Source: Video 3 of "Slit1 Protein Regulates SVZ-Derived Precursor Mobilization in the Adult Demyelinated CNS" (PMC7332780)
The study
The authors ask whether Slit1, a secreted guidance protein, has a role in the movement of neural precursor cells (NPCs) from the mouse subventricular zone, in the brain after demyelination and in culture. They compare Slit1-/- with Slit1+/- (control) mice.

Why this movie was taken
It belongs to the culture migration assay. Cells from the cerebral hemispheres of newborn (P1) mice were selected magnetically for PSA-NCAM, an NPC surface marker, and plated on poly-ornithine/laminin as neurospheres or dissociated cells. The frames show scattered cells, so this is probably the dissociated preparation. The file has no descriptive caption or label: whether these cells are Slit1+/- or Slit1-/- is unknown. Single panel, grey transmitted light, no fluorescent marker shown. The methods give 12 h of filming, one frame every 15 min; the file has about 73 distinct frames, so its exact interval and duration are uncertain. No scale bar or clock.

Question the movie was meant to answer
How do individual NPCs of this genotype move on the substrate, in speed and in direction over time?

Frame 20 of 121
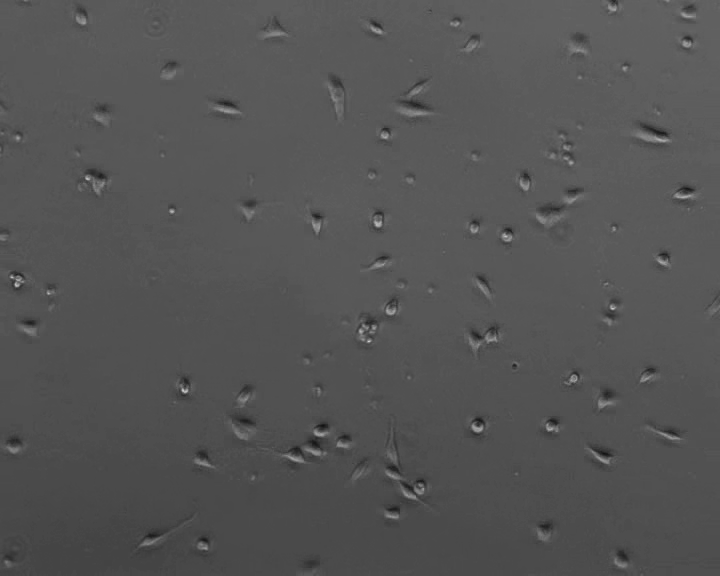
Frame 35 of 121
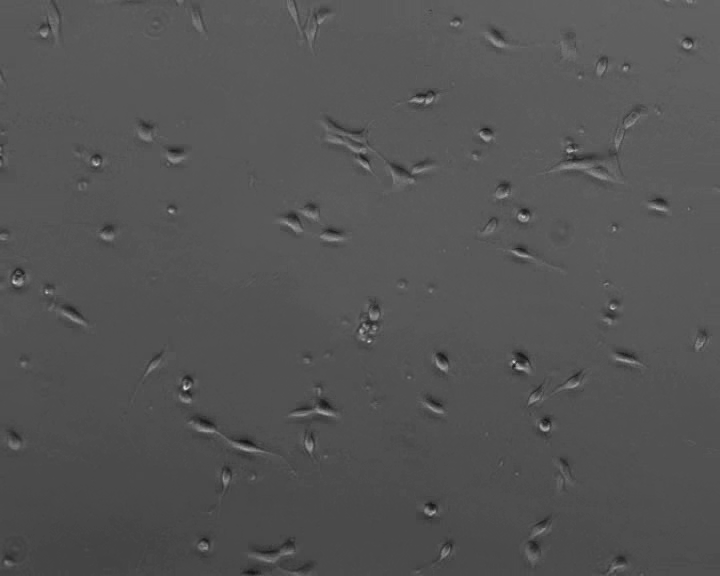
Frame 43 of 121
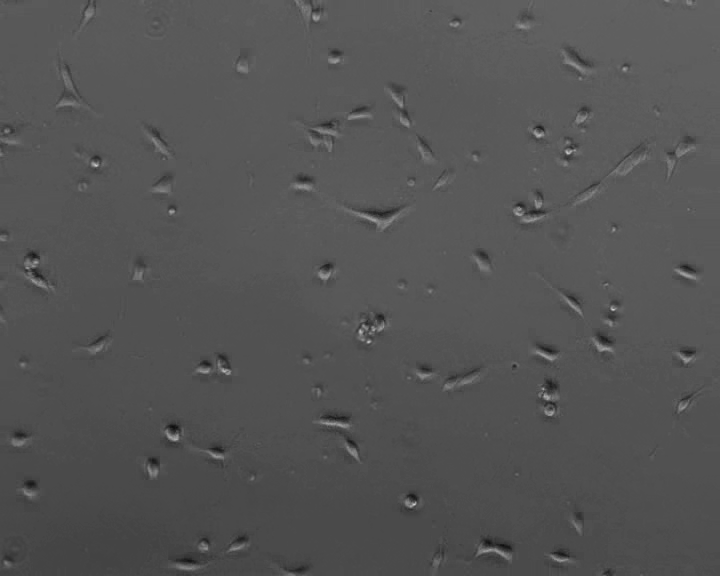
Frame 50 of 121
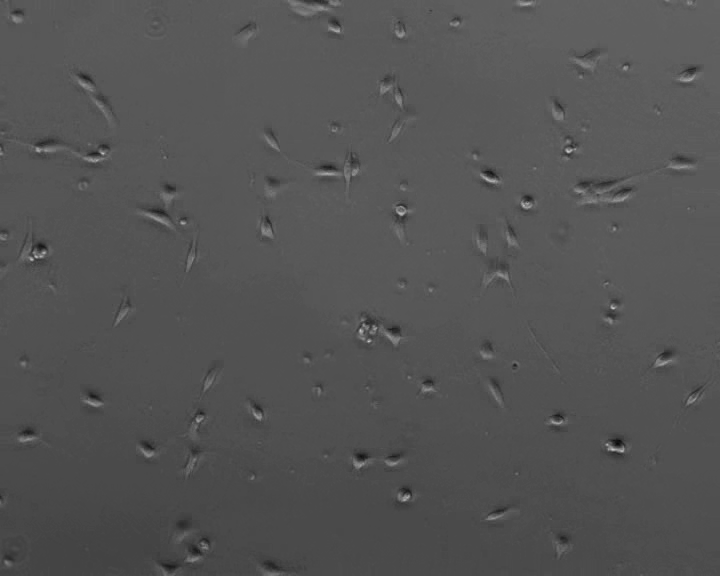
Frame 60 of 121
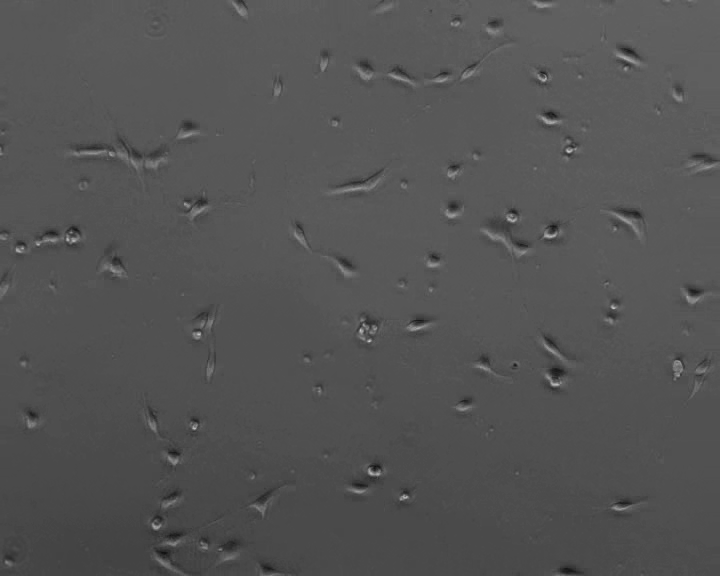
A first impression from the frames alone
A round, non-spreading cell is moved in discrete steps, apparently by neighbours that touch it. Seen: one round, refractile body never clearly spreads or extends a process. It stays put for long stretches (frames 1-11, 28-42, 45-55, 66-73, 86-121) and shifts in jumps between them. A motile cell lies against it around most jumps (frames 14-18, 28, 43, 59-62, 79), and it ends about a third of the close-up width from where it began, mostly to the right. Nearby debris stays fixed, so stage drift cannot explain this. Inference: weakly attached cells can be passive passengers, pushed or hauled by transient adhesion to migrating precursors. A tracking assay would score that displacement as the cell's own slow, paused migration. Identity is least certain across frames 79-86, when two compact bodies sit side by side. The notes did not follow this cell.

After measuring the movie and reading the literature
Crawling neighbours move one round, non-spread cell
In a culture of migrating mouse brain precursor cells, one round cell that never spreads stays still for long stretches and made 18 of its 20 shifts while another cell touched it, so its slow apparent migration is probably mostly passive transport.

The movie was made to ask how precursor cells migrate. One object in it seems not to migrate by itself. A smooth, bright, round cell lies at (500,225) in the first image and at (600,251) in the last. I followed it through all 73 distinct images. It shows no flattening and no process of its own. Usually it is still, with a median of 0.8 px between images; its travel of about 222 px is made in 20 steps. The best-tracked debris does not travel, so the stage did not.

The steps belong to visits. In 18 of 20 a neighbour touches the cell in the image before or after. All five contact episodes include movement; four of six contact-free ones include none. The excess of movement in contact is larger than in all 63 time shifts, with or without the largest step. This is still one cell, and the coupling is weaker in the second half. The first reader feared an exchange of identity at files 79-86; the other compact body there is rough, larger and apart.

Contact is not sufficient. The cell stays in 23 of 41 contact intervals. Two round bodies in Video 4 stay in 58 of 61; one was nudged three times. Another round body in Video 3 disappears from its place just after a cell arrives, but its fate is unclear.

How it is moved is untested. At d33-36 it goes toward the touching neighbour, as if hauled; at d37-38 and d46-47 directly away, as if pushed. Elsewhere directions are mixed, and neighbour motion could not be paired with the steps. Weak attachment or death would explain passive carriage, but neither was measured. Roundness is not proof: another round body in this movie later crawled, and the Video 4 body moved before it rounded up. A living cell roused by contact remains possible, as contact does speed oligodendrocyte progenitors (PMC13542502). An 8-px step at d44-45 has no visible contact.

The source paper does not report this (text; Figure 6; Image_2). The passages read state no rule for leaving out round or touched cells, but nothing shows that such cells were tracked, so an effect on its speeds is only a caution. The principle is published: beads stay until a Dictyostelium cell touches them and are then dragged in 24 of 44 collisions (PMC6364505). What is left as new is a single example with a rounded cell as cargo among neural precursors.

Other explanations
1. Contact-stimulated own motility of a living round precursor: about 15%. For: contact raises OPC speed (PMC13542502). Against: no visible change of shape or process at about 10-min sampling; movement both toward and away from contacts. Not excluded.
2. Independent intermittent motility, contact coincidental in a crowded field: about 6%. For: d44-45, 8 px, no contact in either image; the weaker coupling in the second half. Against: time-shift and episode tests, n of one cell.
3. Medium flow or stage movement for the whole pattern: about 2%. Debris and registration exclude stage drift. A local disturbance, or an unseen contact between images, could explain d44-45, where image texture changes and frame difference peaks at 3.23.
4. Identity swap: about 2%. No second smooth round body near enough at the jumps.

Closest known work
PMC6364505 (opened), nearest: Dictyostelium as trucks. Same: particles stay still until a crawling cell touches them, then may be dragged by unspecific adhesion; 24 of 44 collisions (55%) succeed. Differs: amoebae and polystyrene beads. Left as new: a rounded cell as the cargo, among mouse neural precursors, in one example.
PMC13542502 (opened): neuroblast contact transiently speeds OPC migration. Same: neural lineage, speed rise during contact. Differs: OPCs are bipolar and actively migrating; slices tracked only such cells; passages read do not treat passive carriage.
PMC5847236 (abstract only): model in which cells shove residents aside; no neural data.

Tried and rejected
Automatic detection of all round bodies. Strict version: in Video 3, three other static bodies gave 0 moves in 19 contact intervals, which speaks against contact being sufficient; it found none in Video 4 (unsuitable template, uninformative). Loose version: 64 moves with contact and 4 without in Video 3, 57 and 26 in Video 4; the Video 4 figure goes against a contact rule at face value, but links jump to passing cells and detection centres jitter, so neither total is used.
Whole-trajectory time shift as a null: own-position occupancy ranged 0.25-0.89; with the two smallest offsets and in one late offset it gave 13-19 moves in contact, so it does not support the claim and is too variable to decide.
Video 4 body A after about d70: NCC falls (0.74 at the end, minimum 0.43), so its apparent last displacement is not counted.
Body (389,314) in Video 3 spreads and crawls, and Video 4 (493,382) moves while changing shape without contact: both are active cells, showing that roundness alone does not prove passivity. Video 4 body A itself moved before rounding up at about d5.

